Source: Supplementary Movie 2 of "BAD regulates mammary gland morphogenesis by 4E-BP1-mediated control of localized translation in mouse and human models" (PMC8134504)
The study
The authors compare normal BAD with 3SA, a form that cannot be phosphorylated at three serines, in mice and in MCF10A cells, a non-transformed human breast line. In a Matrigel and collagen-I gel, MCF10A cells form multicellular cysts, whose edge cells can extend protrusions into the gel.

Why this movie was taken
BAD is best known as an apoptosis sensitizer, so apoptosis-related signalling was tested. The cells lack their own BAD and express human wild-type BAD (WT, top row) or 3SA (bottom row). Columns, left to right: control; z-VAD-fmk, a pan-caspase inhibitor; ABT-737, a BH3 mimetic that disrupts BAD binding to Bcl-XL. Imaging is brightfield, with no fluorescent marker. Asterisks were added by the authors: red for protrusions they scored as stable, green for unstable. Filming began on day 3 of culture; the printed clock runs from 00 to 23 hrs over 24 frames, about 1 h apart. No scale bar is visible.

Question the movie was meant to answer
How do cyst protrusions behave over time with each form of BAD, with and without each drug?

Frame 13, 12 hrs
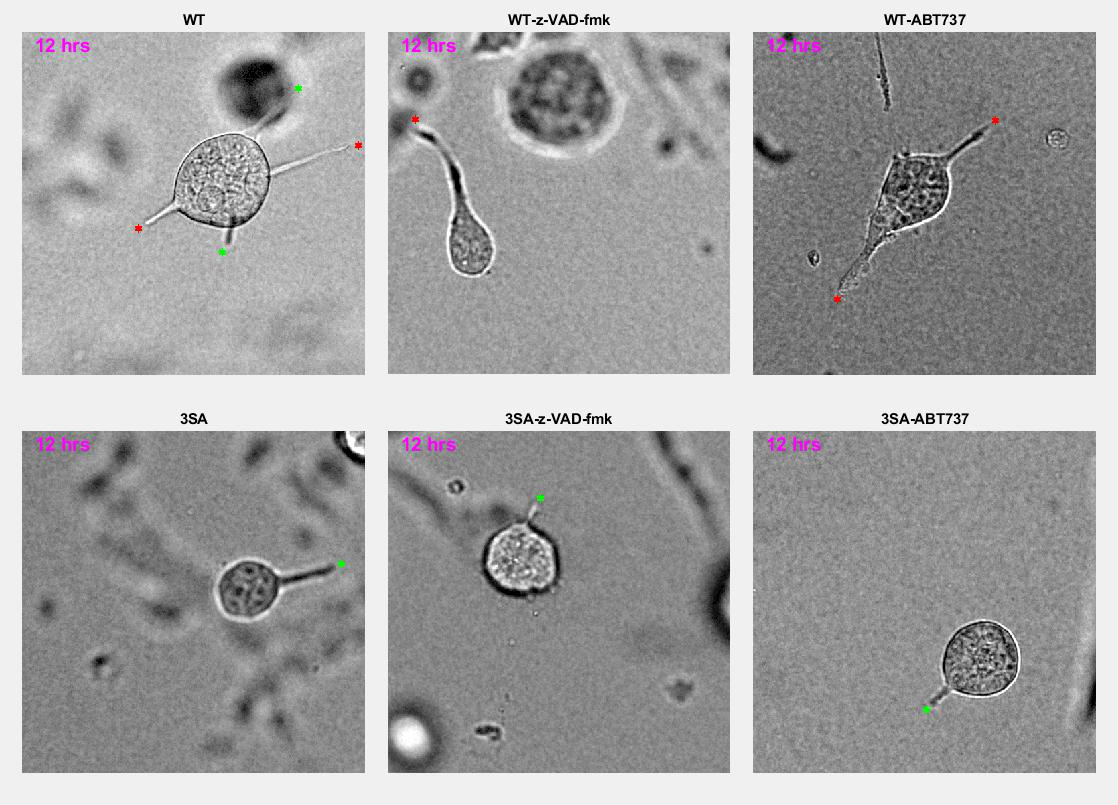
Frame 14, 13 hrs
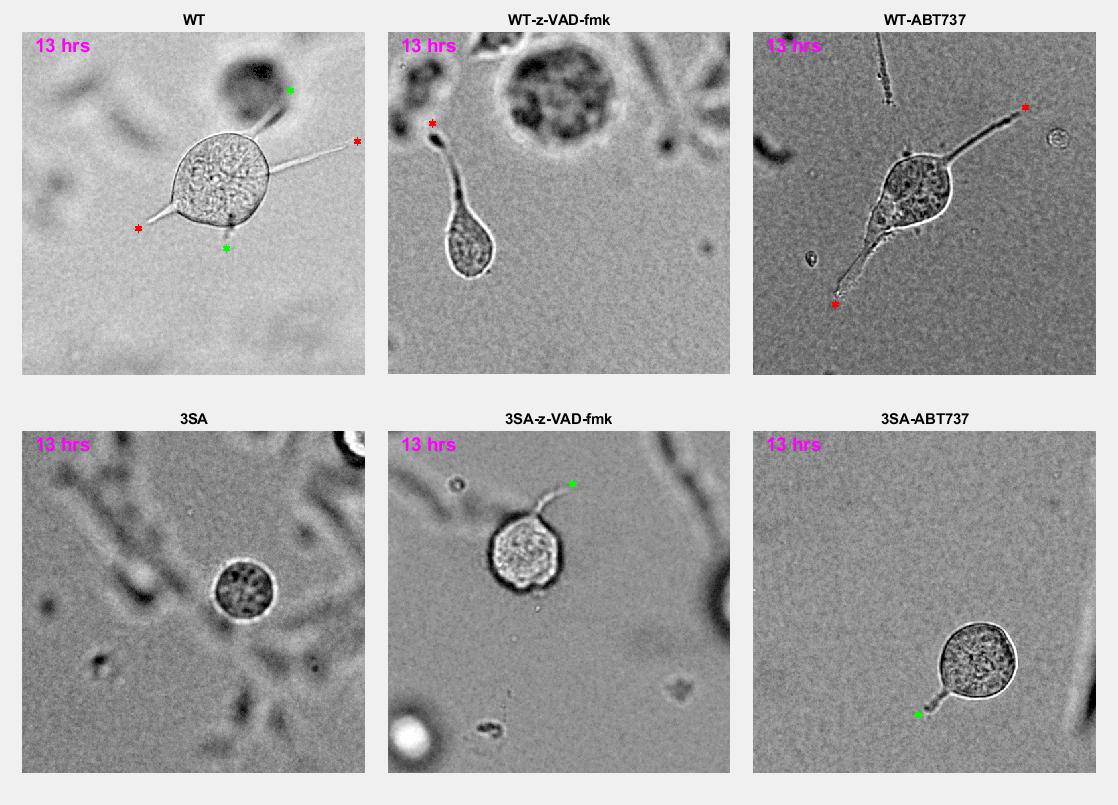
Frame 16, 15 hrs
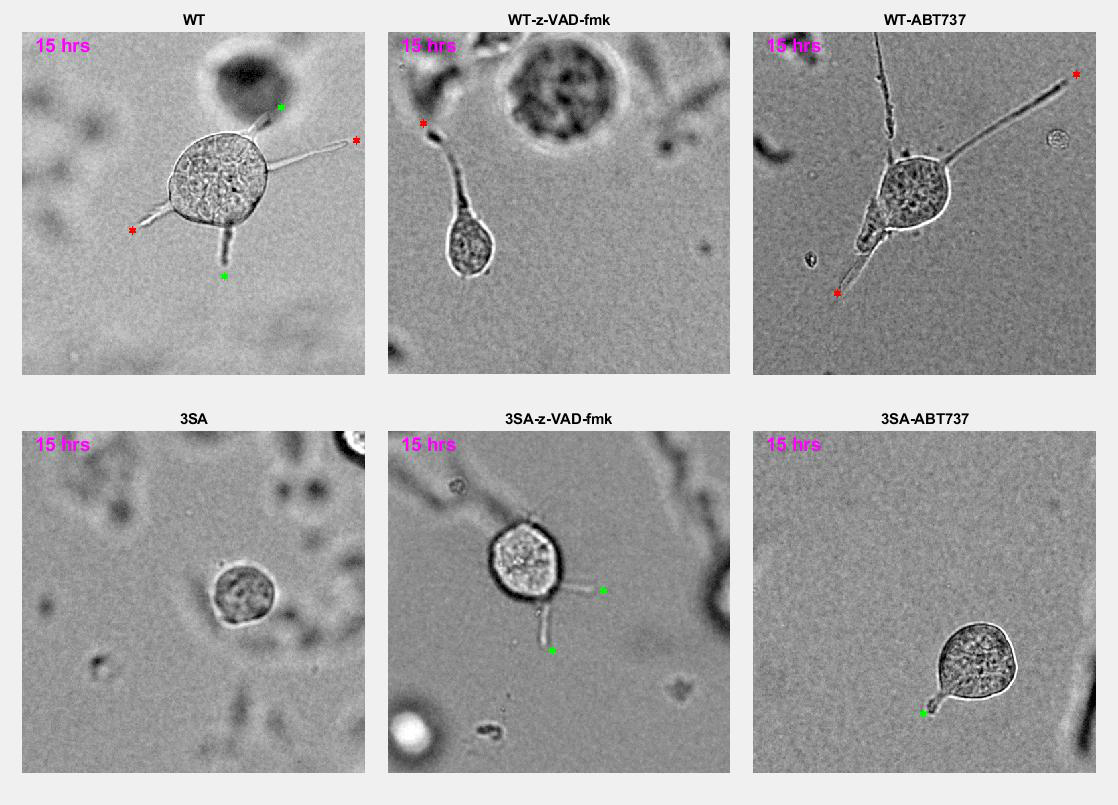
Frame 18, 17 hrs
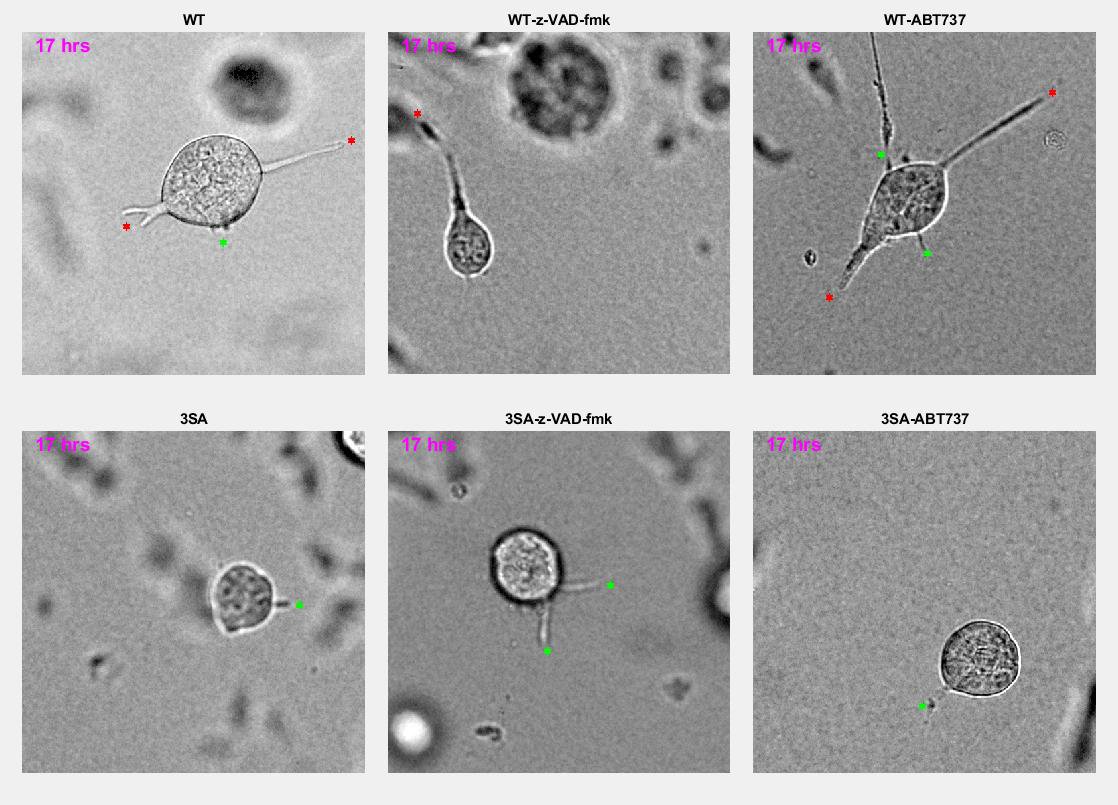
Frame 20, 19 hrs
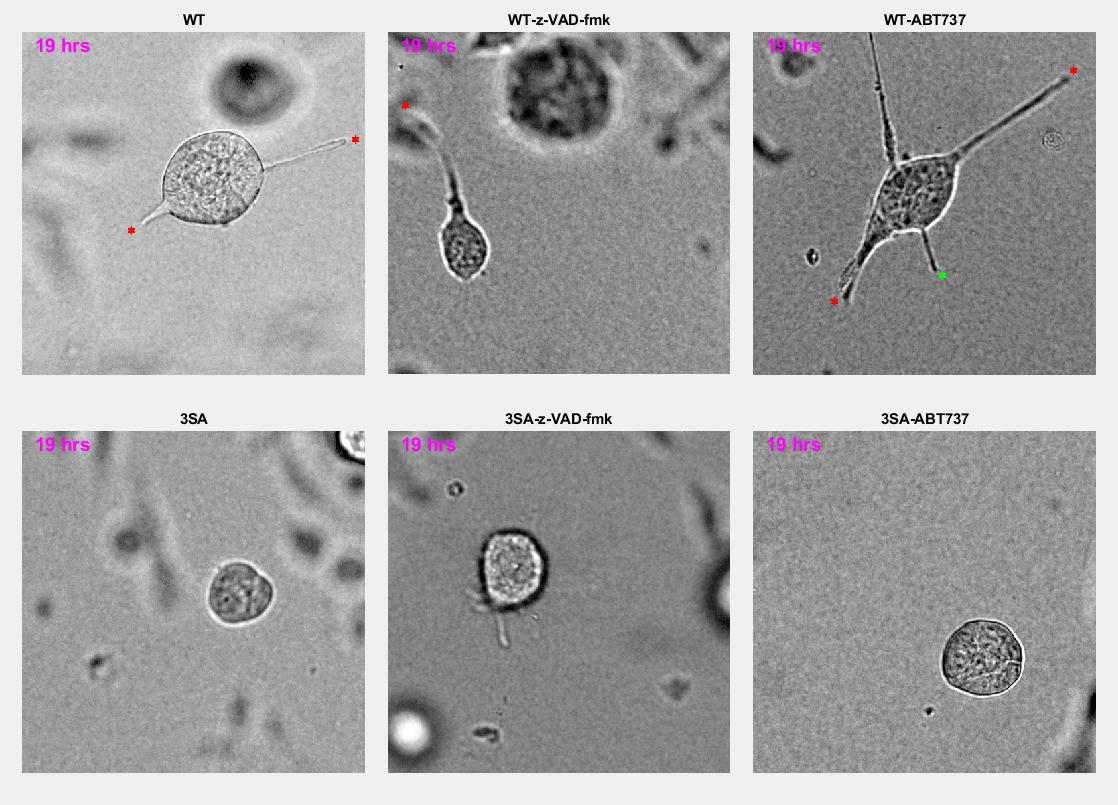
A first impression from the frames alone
Retraction looks nearly all-or-none in 3SA but partial and reversible in WT. Seen: the 3SA process grows over about two hours to nearly a cyst diameter, then is wholly gone at 13 hrs. WT + ABT-737 loses well over half of its longest process by 22 hrs but regrows it by about a third at 23 hrs, and an untreated WT process fades at 13 hrs and regrows by 15 hrs. Inference: WT shafts may have intermediate anchors or a rescue step that halts retraction, as microtubule rescue halts shrinkage, so 3SA may lack retraction arrest rather than growth or initiation. There are counter-examples: WT side processes vanish completely (ABT-737, 20 hrs) and the z-VAD-fmk 3SA pair fluctuates in length before loss.

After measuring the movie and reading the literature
BAD-mutant breast-cell protrusions retract in steps too
Mutant-BAD protrusions also shrink in steps (11 of 20 large hourly losses were partial), so they are not all-or-none; they regrew less often than normal ones in these few cysts, which may simply reflect their known shorter lifetime.

The decisive test, rescue probability matched for age, length and thickness, cannot be run on hourly single-plane movies of a few chosen cysts, and nothing here shows mechanism.

MCF10A cysts push thin processes into the gel; some mature, many are withdrawn. The first reader proposed that 3SA processes go all at once, whereas normal ones shrink partly and recover.

The events are real. The 3SA process grows for two hours and is absent at 13 hrs, with marker lengths of 0.15, 0.50 and 0.78 cyst diameters and pixel extent 24, 42, then 0 px. The cyst stays sharp and no aligned shadow remains, though tilt is not excluded. The WT+ABT-737 process falls from 1.84 to 0.68 diameters and regrows by 19-20%, less than the stated third; its base thickens meanwhile. The untreated WT process shrinks, regrows, then disappears.

All-or-none does not hold. After removing marker errors, 11 of 20 large hourly 3SA losses were partial, against 7 of 9 in WT, p=0.41 (uncleaned 11 of 23 and 7 of 11). A 3SA process in Movie 1 shrinks to a stub, persists for hours, regrows fourfold and only then vanishes. WT side processes can also vanish.

A weaker difference goes the reader's way. Regrowth in the hour after a partial loss occurred in 3 of 7 WT and 0 of 11 3SA events (p=0.043; 0 of 9 and p=0.06 without marker gaps). Counting any later regrowth, 4 of 5 WT and 1 of 9 3SA processes recovered (p=0.023). Among processes marked unstable the gap is not significant (1 of 3 versus 0 of 9, p=0.25; 1 of 2 versus 1 of 9, p=0.35). These tests are post hoc, events are not independent, and processes that recover tend to be marked stable, so this may restate shorter lifetime.

The paper reports that lifetime difference: equal initiation, about threefold shorter 3SA lifetime, less paxillin and F-actin, lifetimes with both drugs, and rescue by 4E-BP1 knockdown. It reads this as failed adhesion stabilization, close to 'lacking retraction arrest'. The nearest other paper opened shows translation-inhibited protrusions starting but retracting.

Conclusion: real events, wrong headline contrast. What is left as new is a possible lower regrowth rate in 3SA, suggestive only. Anchors and microtubule rescue are untested.

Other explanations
1. Genuinely lower rescue probability per shortening event in 3SA (about 25%). For: 3/7 versus 0/11, and 4/5 versus 1/9 processes; lower paxillin and F-actin in 3SA protrusions (Fig. 4d,e). Against: not significant among unstable-marked processes, no age or length match, one clear 3SA regrowth. Anchors along the shaft or microtubule rescue are untested: no marker.

2. Strict all-or-none retraction in 3SA (under 3%). Against: 11 of 20 losses partial, visible in raw frames for Movie 3 3SA at 21-23 hrs and z-VAD at 16-18 hrs.

3. The vanished 3SA process tilted out of focus (about 10% for that event). For: single plane, hourly sampling, blurred streaks to the lower right at frames 14-15. Against: no aligned residue, cyst still sharp.

4. Breakage or shedding rather than retraction (about 10%, some events). For: beads remain where the shaft was in Movie 1 3SA at 24 hrs. Against: none at the main 3SA site.

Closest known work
Nearest besides the source: PMC4643311 (opened). Translation-inhibited MDA-MB231 protrusions initiate but are unstable and retract back, also destabilized in 3D collagen. Same: initiation spared, stability lost. Differs: cell line, trigger, no per-event rescue count in passages read.

PMC8134504 (source, opened): already reports normal initiation with reduced lifetime and adhesions in 3SA. Left as new: only the possible lower regrowth per shortening event.

PMC3972096 (opened): human breast cells in collagen/Matrigel, longer protrusions without Matrigel; no BAD, no rescue analysis in passages read.

PMC2684528 (not opened, abstract): Nudel supports protrusions through paxillin-containing nascent adhesions.

PMC7265309 (not opened, abstract): microtubule loss promotes protrusion retraction in dendritic cells; precedent for the microtubule idea in another cell type.

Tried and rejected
Strict all-or-none: rejected. Repeated frames: none in three panels tested, frame differences never near zero; global defocus at 13 hrs rejected. First pixel-profile script returned nothing, replaced; the replacement breaks along the uneven ABT-737 shaft at frames 16-21, gives erratic values for some Movie 1 frames and misses pale z-VAD 3SA shafts and the WT side process at some frames, so those rest on markers and eye. Both 4E-BP1 knockdown panels dropped: segmentation failed. False 'total' losses removed by eye before a check: two WT z-VAD fork relabels, two z-VAD 3SA at 19 hrs (authors stop marking although processes remain to 23 hrs), one Movie 1 3SA stub still visible. The event cut-offs were set after viewing the movies and several tests were run without correction.

